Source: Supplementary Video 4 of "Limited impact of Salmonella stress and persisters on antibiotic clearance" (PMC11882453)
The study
The authors measure how antibiotics act on bacteria, mainly Salmonella, in infected mice, chemostats and microfluidic devices, comparing colony counts on plates with imaging of single cells.

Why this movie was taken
It tests a second, unrelated pathogen and drug. Staphylococcus aureus (strain PROSA28, a patient isolate from an implant-associated joint infection) carries a plasmid expressing GFP in the cytosol; loss of cytosolic contents, and so of GFP, is used as a sign of death. Fluorescence is shown inverted, so GFP is dark on a light background. Single panel. Cells grow in a microfluidic device at 37 °C in nutrient-poor medium (brain–heart infusion diluted 1:50), receive 12 mg/l flucloxacillin (a β-lactam) in that medium, then drug-free, full-strength brain–heart infusion. The matching figure used a 2 h exposure. One image every 5 min; printed clock in h:min, from -01:00 to 05:55. Zero is probably the start of the drug, but this is not stated. Scale bar probably 5 µm, as in the matching figure.

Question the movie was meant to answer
What happens to individual cells, their GFP signal and their growth before, during and after the drug, and when?

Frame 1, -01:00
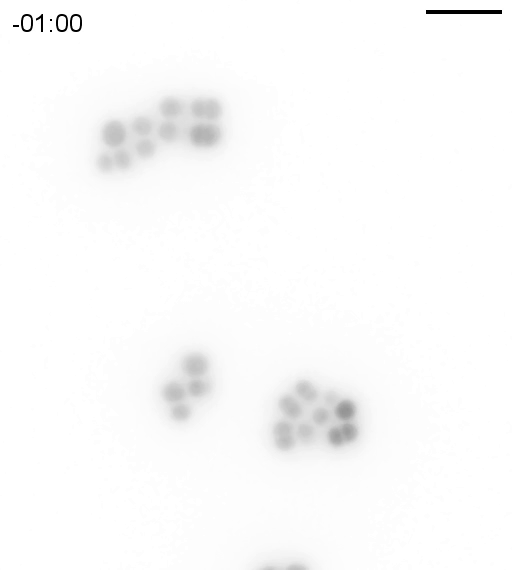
Staphylococcus aureus is a roughly spherical bacterium whose thick peptidoglycan wall holds turgor pressure. It grows by enlarging, building a septum across its middle and splitting into two daughters, and in this species successive division planes are known to rotate, so daughters that stay attached form clusters. Penicillin-binding proteins cross-link the new wall, mostly at the septum. Flucloxacillin acylates these enzymes, so building cells weaken their own wall, often helped by their autolysins, and may burst. Slow growth should soften that blow, which is why the diluted broth matters: the experiment asks how nutrient-limited cells fare under the drug and who regrows in rich broth. Cytosolic GFP stays in while the membrane is intact, though keeping it does not prove a cell can still divide.

An hour before the clock's zero, probably before drug, the bacteria sit in three small clusters, with a fourth just entering view. Nearly all hold GFP, so their envelopes appear intact. Several are tight doublets with a cleft between them, consistent with division under way or just completed, but one frame cannot show the growth rate. GFP varies severalfold even among neighbours: three cells in one cluster are strong while one beside them is barely detectable. Plasmid copy number or expression probably explains this, although focus or an already leaky cell could contribute.

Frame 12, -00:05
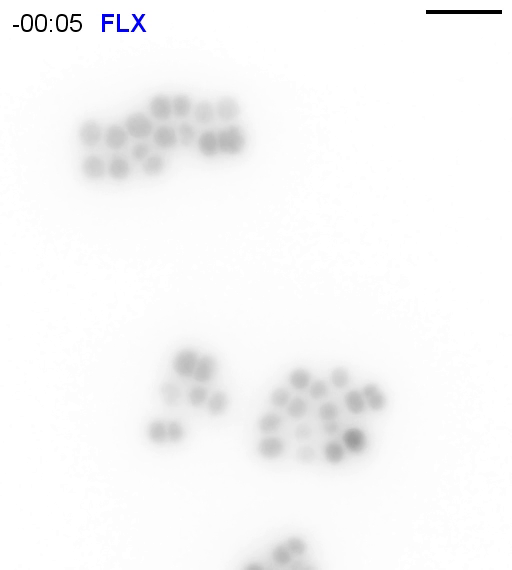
The bacteria are growing and dividing in the dilute broth, so their wall-building machinery, flucloxacillin's target, is active when the FLX label appears at -00:05. This corrects my reading of zero as drug start: the switch is labelled slightly earlier, and zero may mark something else, such as arrival at the cells. The two larger clusters widen their footprint by about 50 to 60% in 55 minutes and their total GFP rises about as much, a doubling time of roughly 80 minutes. The upper cluster goes from about 11 to 15 distinguishable cells and the lower right one from about 12 to 15 or 16, some by cells already septated coming apart; the smallest cluster also splits cells at -00:30 and -00:20. The brightest cell of the lower right cluster is single at -00:35 and a displaced pair at -00:30. Such abrupt separation fits the rapid, mechanically driven splitting known in S. aureus (PMC4999543). In the same cluster one weak body resolves into two very weak cells, the least fluorescent there.

In the smallest cluster, a doublet still strong at -00:10 is only a faint remnant at -00:05. It may have lysed, lifted out of focus or partly detached; one frame cannot tell, and early drug action cannot be excluded.

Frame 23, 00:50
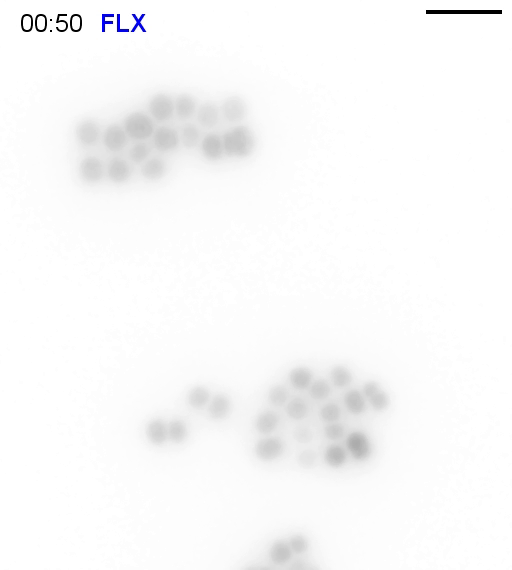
Within about 10 minutes of the switch to flucloxacillin, growth, division and GFP accumulation all nearly stop, yet most cells keep their GFP, so their membranes remain largely intact. The two larger clusters change footprint by no more than about 3% from -00:05 to 00:50, against 50 to 60% in the previous 55 minutes, and their cell numbers hold at about 15 and 15 or 16. Total GFP dips about 8% in every cluster at 00:05, an imaging or medium effect, then stays flat to 00:45. Acylated penicillin-binding proteins explain a division block; the parallel halt in growth and GFP suggests a wider slowdown, although the medium change itself could contribute. The brightest cell of the lower right cluster becomes two-lobed by 00:00 but does not come apart, as expected if a septum already under way was left unsplit.

In the smallest cluster, the place of the faint remnant holds strong, compact GFP again at 00:00, is faint at 00:05 and empty by 00:10. Spilled GFP cannot return, so the dimming at -00:05 was not a complete lysis of that doublet; it probably moved out of focus and back, or another cell settled there briefly. Its final loss could be lysis or detachment. The large, strong doublet, steady through 00:45, is gone at 00:50 with no ghost while its neighbours stay put; rupture and detachment of both cells fit equally well.

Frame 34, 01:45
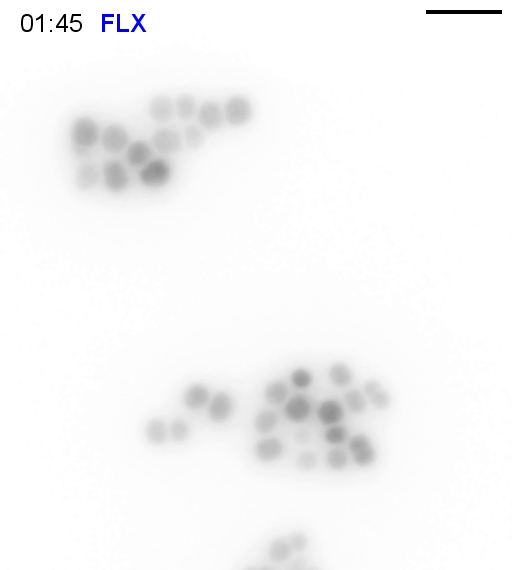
Flucloxacillin is now killing individual cells by breaking their envelopes, while surviving neighbours swell and gain GFP without clearly dividing. At one end of the upper cluster, the strong group turns angular and notched by 00:55, its GFP compacted as if the cytosol were losing water and turgor. It falls to faint ghosts between 01:15 and 01:20 and is gone by 01:30. The large central cell brightens until 01:20, is a pale shell at 01:25, and that shell fades until it has vanished at 01:45. Loss within one five-minute interval fits rupture rather than bleaching. A weak cell in the lower right cluster is also lost.

The general standstill therefore ends under the drug: from about 01:25 total GFP climbs in the three main clusters while the bottom cluster stays flat, which argues against a lighting change. Protein synthesis probably continues while wall assembly fails, and that growth may itself strain the walls. The uppermost cell of the lower right cluster becomes smaller and stronger between 01:40 and 01:45, perhaps compacting similarly.

Because ghosts here linger for five to 15 minutes, the ghostless loss by 00:50 now leans toward detachment.

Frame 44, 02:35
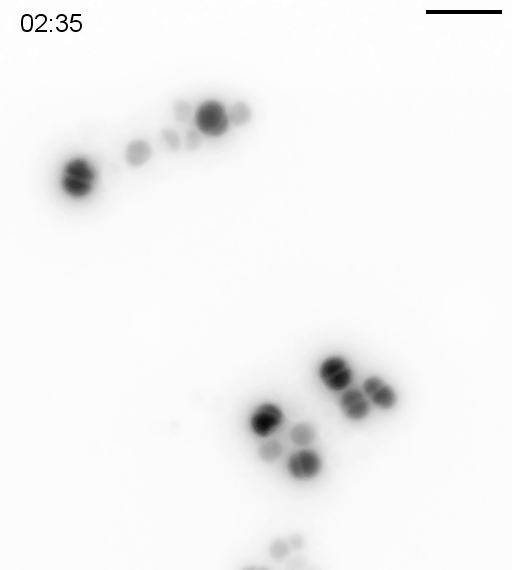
The FLX label is last shown at 02:00 and gone at 02:05, when the background steps up as expected if full-strength broth has arrived, and the population splits: damaged cells keep dying while a few recover. Along one flank of the lower right cluster a cell shrinks at 02:00 and several more at 02:05; they empty over the next 20 minutes. The denser broth may have drawn water from weakened cells, but the first shrank before the medium visibly changed. Compaction again precedes loss: the shrunken cell at the top of that cluster is gone by 01:55. The smallest cluster, intact at 02:10, is mostly ghosts by 02:25, keeps one shrunken body to 02:30 and is gone by 02:35. In the upper cluster, the strongest cell at 02:20 is pale at 02:25, so gaining GFP does not guarantee survival. Killing probably continues because penicillin-binding proteins stay acylated, though slow washout could contribute.

Other cells enlarge, gain GFP and show a sharp midline cleft by 02:35, so septum building has probably resumed. The most striking are the two weakest cells of the lower right cluster: one was already gaining GFP from about 01:35 under the drug, and the other, barely detectable until 02:15, rises sharply by 02:35. Low GFP therefore did not mean death; slower metabolism may have spared them.

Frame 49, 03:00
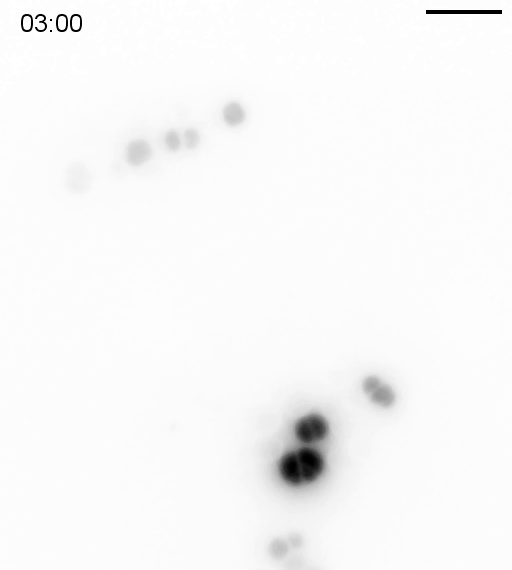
Drug-free rich broth has not stopped the killing: within 25 minutes most of the cells that looked like survivors lose their cytosol, leaving one adjoining pair of bodies clearly recovering. In the lower right cluster, two clefted doublets empty one after the other, by 02:40 and 02:45, and the upper cluster's large cell is gone by 02:45. Such abrupt losses fit rupture. Others fail more slowly: the upper cluster's doublet shrinks by 02:40, then fades to a ghost by 03:00, and another lower right cell dims over about 15 to 20 minutes, suggesting leakage through a smaller breach. A midline cleft was therefore weaker evidence of recovery than I suggested; it may mark a stalled or defective septum.

The recovering pair consists of the two neighbours that had been the weakest in their cluster since before the drug. They enlarge and gain GFP, and by 03:00 both bodies are clefted, the larger one broadening into two lobes. They have probably restored enough penicillin-binding protein activity, perhaps through new synthesis. Two cells cannot show that weak GFP, or the slow growth it might reflect, protects. The remaining faint cells barely change, so they may be intact but dormant, or dead.

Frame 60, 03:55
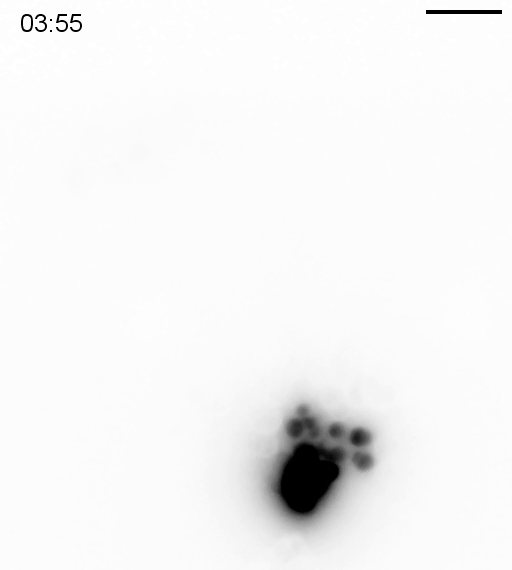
The recovering pair has founded a dividing microcolony, while every other cell still visible at 03:00 has lost its GFP. The lower body splits into several cells by 03:10 to 03:20, and by 03:55 about eight small, weaker cells border a saturated mass too dense to count. These cells are about 1 µm across, smaller than their swollen parents, so wall synthesis and septation are probably working properly again; GFP is shared among more, thinner bodies.

Recovery is not uniform within this lineage. Between 03:20 and 03:30 the lower body's outer lobe pales and keeps fading, and between 03:25 and 03:30 most of the large upper body disappears from its place. Total GFP of the lineage falls about 10% in that second interval although it rises in every other, so lysis explains the loss better than rearrangement. Some descendants probably inherited drug-damaged wall.

The faint cells I called possibly dormant did not persist. In the upper cluster they go one by one, one between 03:05 and 03:10 and a strong-looking pair between 03:15 and 03:20, leaving only traces; the isolated doublet dims until 03:15, and the last cell at the bottom edge goes by about 03:35. Abrupt, staggered losses fit delayed lysis more than a cell merely awaiting regrowth.

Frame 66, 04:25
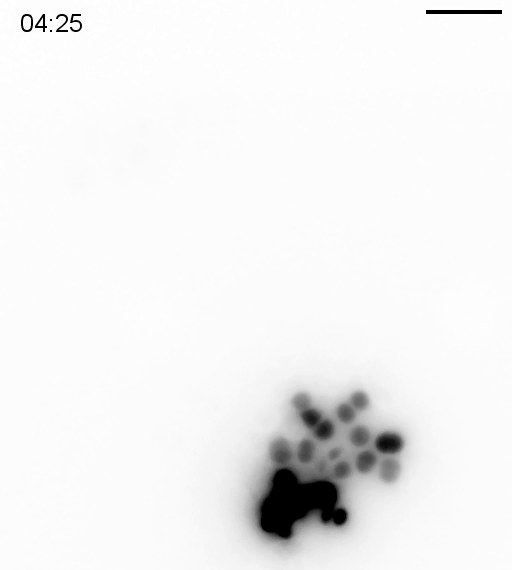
The recovering lineage is now dividing at a pace close to rapid growth in rich broth, so its wall synthesis and daughter separation are largely working again. The weaker cells bordering the mass rise from about eight to 13 or so, some dividing in place and others emerging from the mass. Two outer cells split into pairs between 04:00 and 04:05, and a neighbour follows by 04:15. One of those new daughters is itself a clefted doublet by 04:20, so a cycle probably takes roughly 20 to 30 minutes.

The saturated mass stays compact until 04:10, then becomes notched and opens abruptly into lobes between 04:20 and 04:25, with a small cell at its edge. Division pressure and septum splitting probably loosen it.

Losses continue even here: one cell fades after 04:10 and is gone by 04:20, and tiny faint bodies beside the mass look like leaking remnants. Late lysis from inherited wall damage is plausible, though displacement out of focus could explain the lost cell.

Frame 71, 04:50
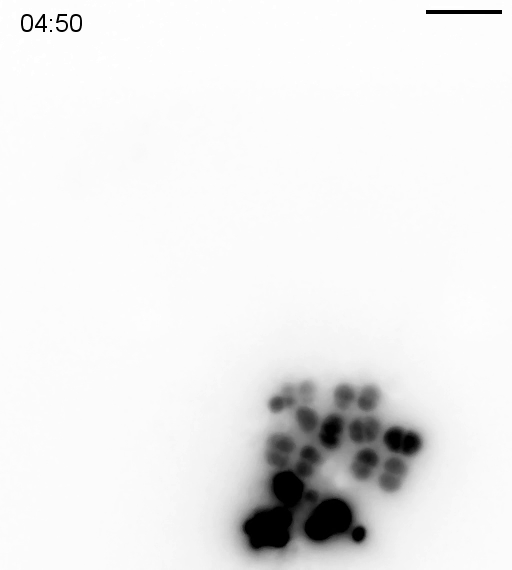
The recovering lineage keeps growing and dividing, and nearly every peripheral cell now builds or splits a septum. The single cell beside the brightest one broadens by 04:30 and is clearly clefted by 04:35; the brightest cell resolves into two over the same period. The upper pair becomes clefted only by about 04:50, so my 20 to 30 minute cycle probably fits only the fastest cells. At the upper left, a diffuse signal beside one weak cell from 04:35 resolves into several small cells by 04:50, probably daughters dividing or coming out of a stacked layer.

The saturated mass holds together until 04:45, then separates into three bodies by 04:50. Growth and turgor probably strained the junctions until autolysins and wall cracking released them. Each body is much larger than a normal coccus, though saturation inflates its outline; they could be unsplit packets of cells or still swollen descendants of the damaged parents.

Losses continue: the small cell above the mass has faded sharply by 04:30 and is gone by 04:40, along with the neighbouring remnants. One of two strong sisters pales by 04:50 while the other forms a doublet, suggesting leakage, although a focus shift is possible.

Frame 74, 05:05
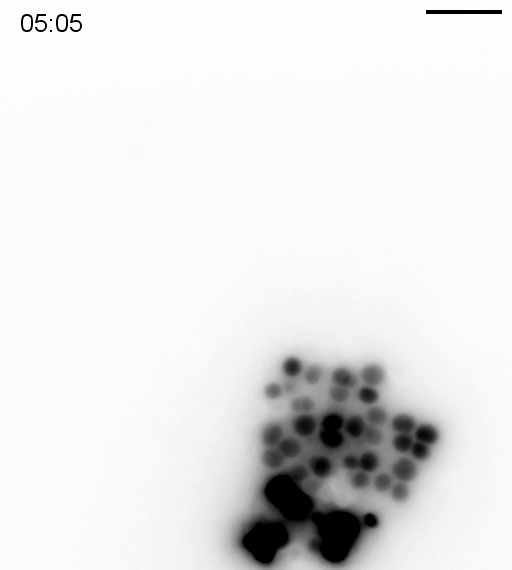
The recovering lineage goes through a near-synchronous burst of daughter separation, showing that most of these descendants can now both build septa and split them. About 20 to 22 distinguishable peripheral cells at 04:50 become about 30 by 05:05, mostly between 04:55 and 05:00, when doublets come apart into smaller, rounder cells. The strong outer pair becomes a tetrad by 05:00, its new clefts roughly perpendicular to the old one, so this movie directly supports rotation of the division plane. Similar cycle lengths since a shared ancestor probably explain the synchrony.

The sister I suspected of leaking at 04:50 is two-lobed by 04:55 and then splits into a strong and a pale body, so a focus shift or tilt explains its paling better. Unequal daughter brightness likewise probably reflects depth or volume.

The large upper body elongates by 05:05 while the lower two change outline, suggesting growth or internal rearrangement. No large GFP-filled body empties, although one tiny cell dwindles to a speck, perhaps leaking.

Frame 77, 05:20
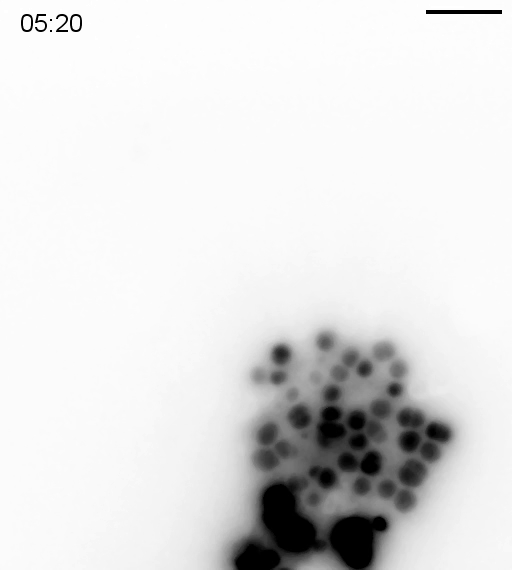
The recovering lineage enters its next round of division, with rich broth supporting growth and septation in most cells. Distinguishable peripheral cells rise from about 30 to about 43. Several closely joined cells near the colony edge come apart between 05:10 and 05:15, fitting quick septum splitting rather than gradual pinching. The tetrad whose clefts appeared at 04:55 enlarges, and two of its cells are clefted again by 05:10, so their next septa arrive within about 15 minutes, at the fast end of my cycle estimate. New strong cells also appear beside the brightest pair by 05:10 and near its neighbour by 05:20, probably daughters released from a stacked layer.

The large upper body develops two lobes by 05:20, suggesting that it is a packet of cells loosening under growth.

Loss or movement out of focus continues: one of two weak, newly separated sisters nearly fades away. The 05:05 speck may not have leaked, because a distinct cell occupies its place by 05:15, although neighbours could have shifted there.

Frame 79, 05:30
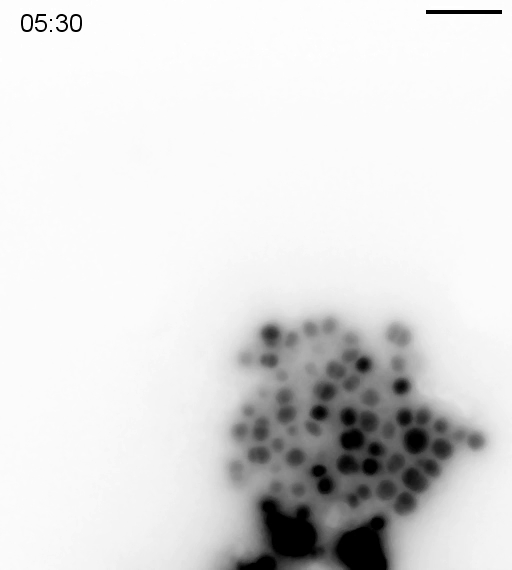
The recovering colony goes through a second burst of daughter release and spreads into a looser layer, so most descendants still complete and split their septa. Distinguishable peripheral cells rise from about 43 to about 60 in 10 minutes. A steady 20 minute cycle could just produce that, but the colony's footprint grows only about 20% meanwhile, so synchronous splitting and unstacking probably add to new division. The overlapping strong cells in the middle come apart by 05:25 and weaker cells appear around them, as if pressure from growth had pushed a stacked layer flat. Two clefted cells of the former tetrad split by 05:25, about 25 minutes after their own release, which directly gives the cycle of a fast cell. The cell at the leading edge divides by 05:30.

The large upper body's upper lobe shrinks abruptly by 05:25, leaving small coccus-sized knobs by 05:30, while weaker cells appear nearby. This strengthens the packet interpretation, although lysis of part of it remains possible.

One very strong cell enlarges without a clear cleft by 05:30; it may be delayed in division or overlie another cell.

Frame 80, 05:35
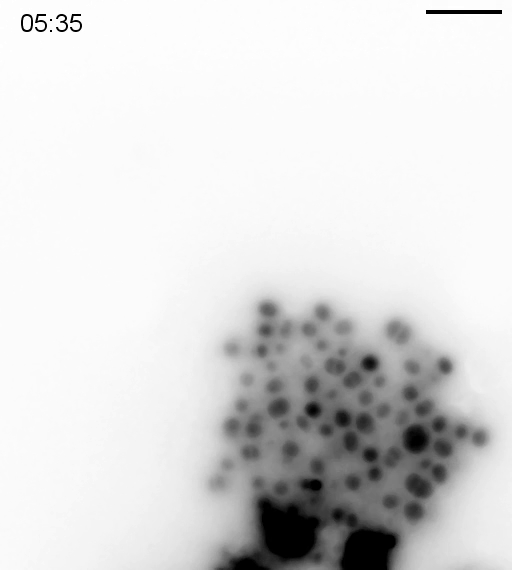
The recovering colony keeps releasing daughters and spreads into a looser layer, showing that growth and septum splitting still work in most descendants. Distinguishable peripheral cells rise from about 60 to roughly 70, while the upper and left fronts advance by about 1 to 1.5 µm. The strong cell near the upper left edge separates into two weaker bodies. The overlapping strong cells in the middle give way to spaced, weaker ones, supporting unstacking as well as division. A blurred cell also reaches the bottom edge of the field apart from the visible colony, so cells are present just outside the view.

The very strong cell remains about 1.7 µm across and uncleft while a close neighbour becomes a clear doublet. Stacking should have loosened by now, so delayed division probably explains it better, perhaps from residual wall damage.

The large upper body's edge breaks into coccus-sized knobs, further supporting a packet of unsplit cells. Nearby, one strong pair is replaced by a weak cell and a small, very strong body with a tiny attached lobe. That could be compaction before lysis, but overlap or rearrangement is equally possible.

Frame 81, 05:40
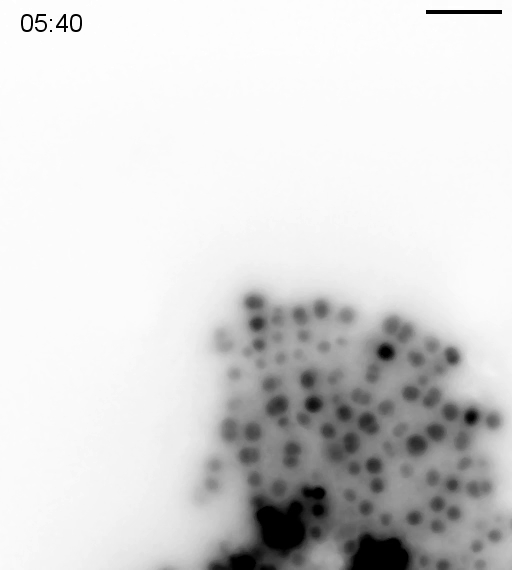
The recovering colony spreads abruptly, mostly along the flank beside its large bodies, through a further burst of daughter release. Distinguishable peripheral cells rise from about 70 to 90 or so, and that flank advances roughly 4 to 7 µm. Five minutes is too short for so much new division, so autolysin-driven septum splitting and unstacking under growth pressure probably release cells already formed, and some may have moved in from below the field, where a cell already lay at the edge. The large doublet near that edge is replaced by several smaller, weaker cells.

The very strong, uncleft cell becomes smaller and weaker, with another strong cell close by. It has probably divided or unstacked, which weakens my delayed-division reading; partial leakage is less likely but possible. A nearby edge cell strengthens sharply, too fast for new GFP synthesis alone, so another cell probably now overlies it.

The small strong body I suspected of compacting persists as a strong pair with a larger second lobe, arguing against imminent lysis. Individual cells emerge beside the large upper body as it shrinks, again fitting a packet coming apart.

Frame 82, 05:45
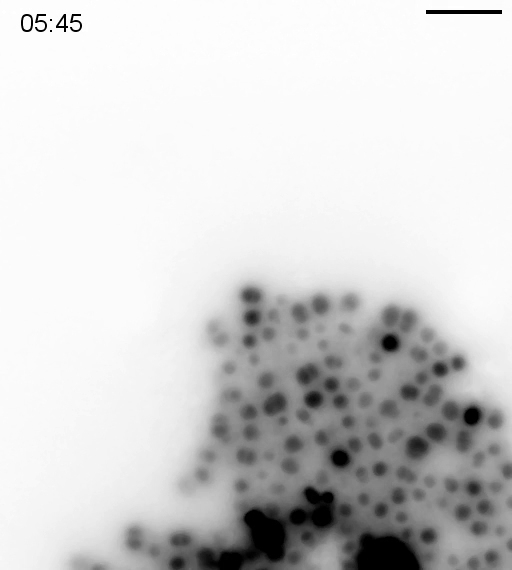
The recovering colony keeps shedding daughters, now mostly outward along its lower flank, where eight or so cells stand in an area nearly empty five minutes ago, extending that edge by roughly 6 to 9 µm. The upper front moves less than 1 µm. So large a local jump exceeds any growth rate; cells were probably pushed out of the crowded packets there, some perhaps from below the field, where a blurred cell had reached the edge by 05:40. Distinguishable peripheral cells reach about 110.

A tight doublet at the upper right edge becomes two separate, rounder cells, again fitting abrupt septum splitting. The large upper body narrows and turns knobbly as strong cells stand beside it, with no pale ghost, consistent with a packet coming apart rather than lysing.

The edge cell that strengthened by 05:40 is now stronger and slightly larger, so shrinkage before lysis is unlikely; overlap remains likelier. Another very strong cell appears mid-colony where only a blurred one lay, too quickly for new GFP synthesis alone, so it probably moved in or into focus.

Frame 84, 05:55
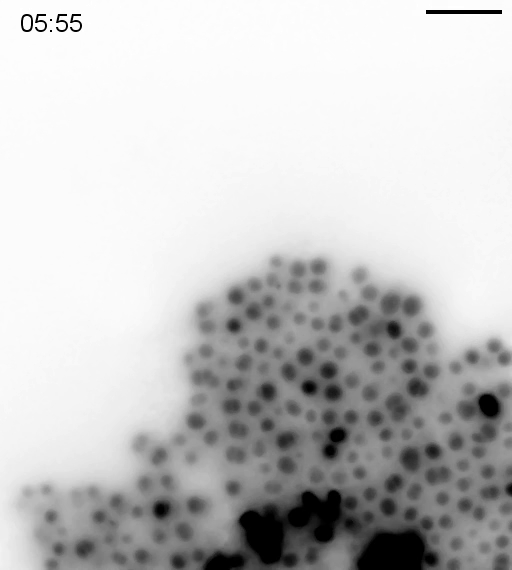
The recovering lineage ends the movie still dividing fast, so one adjoining pair of survivors has restored a population in which all other visible cells from before the drug died. Distinguishable peripheral cells rise from about 110 to about 170. Reaching that number from the two clefted bodies of 03:00 implies an average doubling time of about 30 minutes, or less given the uncounted packets and cells beyond the field. The colony's footprint gives a similar figure, doubling in about 29 minutes since 05:20, although flattening and cells entering from outside the field add to it.

The upper front advances about 2 µm, and the lower flank widens by about 3 µm as its cells fill in toward the main colony, probably through division and pushing from packets.

The very strong mid-colony cell becomes two-lobed by 05:50 and two separate cells by 05:55, so high GFP can mark a viable cell. Another, near the right edge, enlarges to about 1.5 µm without a cleft, suggesting delayed division or an unsplit packet. A third, near the upper front, weakens beside a diffuse haze; leakage or loss of an overlying cell could explain it. The large bodies persist, perhaps reflecting lingering septum-splitting defects.

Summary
S. aureus holds turgor with a peptidoglycan wall that penicillin-binding proteins cross-link, mainly at the septum, and autolysins help split. Flucloxacillin blocks the cross-linking. From -01:00 to -00:05 the bacteria grew and divided in dilute broth, footprint and GFP rising about 50 to 60%, so the target was active. The drug label runs from -00:05 to 02:00. Growth, division and GFP accumulation nearly stopped within about 10 minutes, with most cells keeping GFP. From about 00:55 some cells swelled and gained GFP, so protein synthesis probably outlasted sound wall assembly. Clear lysis began between 01:15 and 01:20, often within one five-minute interval, and continued after the switch to rich broth. Clefted bodies that looked like survivors at 02:35 mostly emptied by 03:00, probably because growth strained faulty walls. One adjoining pair, the two weakest cells of its cluster since before the drug, recovered. It was a dividing microcolony by 03:55, and by 05:55 about 170 distinguishable cells lay around unresolved bodies, having spread partly by abrupt septum splitting and unstacking.

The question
The movie answers this partly. After the switch, growth and division stall first (by about 00:05), then cells lose GFP individually from about 01:15; losses continue to about 03:35, long after drug removal. Growth resumes from one pair, gaining GFP by 02:35, clefted by 03:00 and dividing by 03:10 to 03:20, with a doubling time near 30 minutes. The frames at 02:35, 04:50 and 05:55 show delayed killing, then regrowth. Abrupt emptying through pale ghosts strongly supports lysis, but ghostless losses, such as that by 00:50, could be detachment, and one doublet site dimmed at -00:05 yet was strong again at 00:00, so a single dim frame is not proof of death. Neither strong GFP nor weak GFP predicted fate: strong cells lysed and the weakest pair regrew. With so few cells, no untreated control and some cells beyond the field, the movie cannot give a survival rate or separate drug after-effects from slow washout or the richer medium.

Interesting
First, many cells intact at drug removal lysed over the next 90 minutes, including swollen, clefted ones. Rich broth may drive growth faster than penicillin-binding proteins are replaced; work on S. aureus mutants also suggests that beta-lactams upset the coordination of septum building and splitting, not only wall strength (PMC6760813). I am confident of the delay, less of the cause. Switching to drug-free dilute broth instead, with a tracer dye timing washout, would test it.

Second, the founders were the two neighbouring cells with the least GFP in their cluster. Slow metabolism may have spared them, since slow-growing bacteria are known to resist beta-lactam killing (PMC6029783), but low plasmid copy number or chance fits too. Confidence is high in the tracking, low in the cause. Scoring GFP and growth rate before the drug against fate in hundreds of cells would test it.

Third, the recovering lineage holds large GFP-filled bodies beside normal cocci to the end. Shedding of individual cells suggests packets with delayed septum splitting, perhaps from inherited wall damage; I am fairly confident of packets, unsure of cause. Membrane dye, fluorescent D-amino acids and three-dimensional imaging would resolve septa; autolysin mutants and untreated colonies would test the cause.

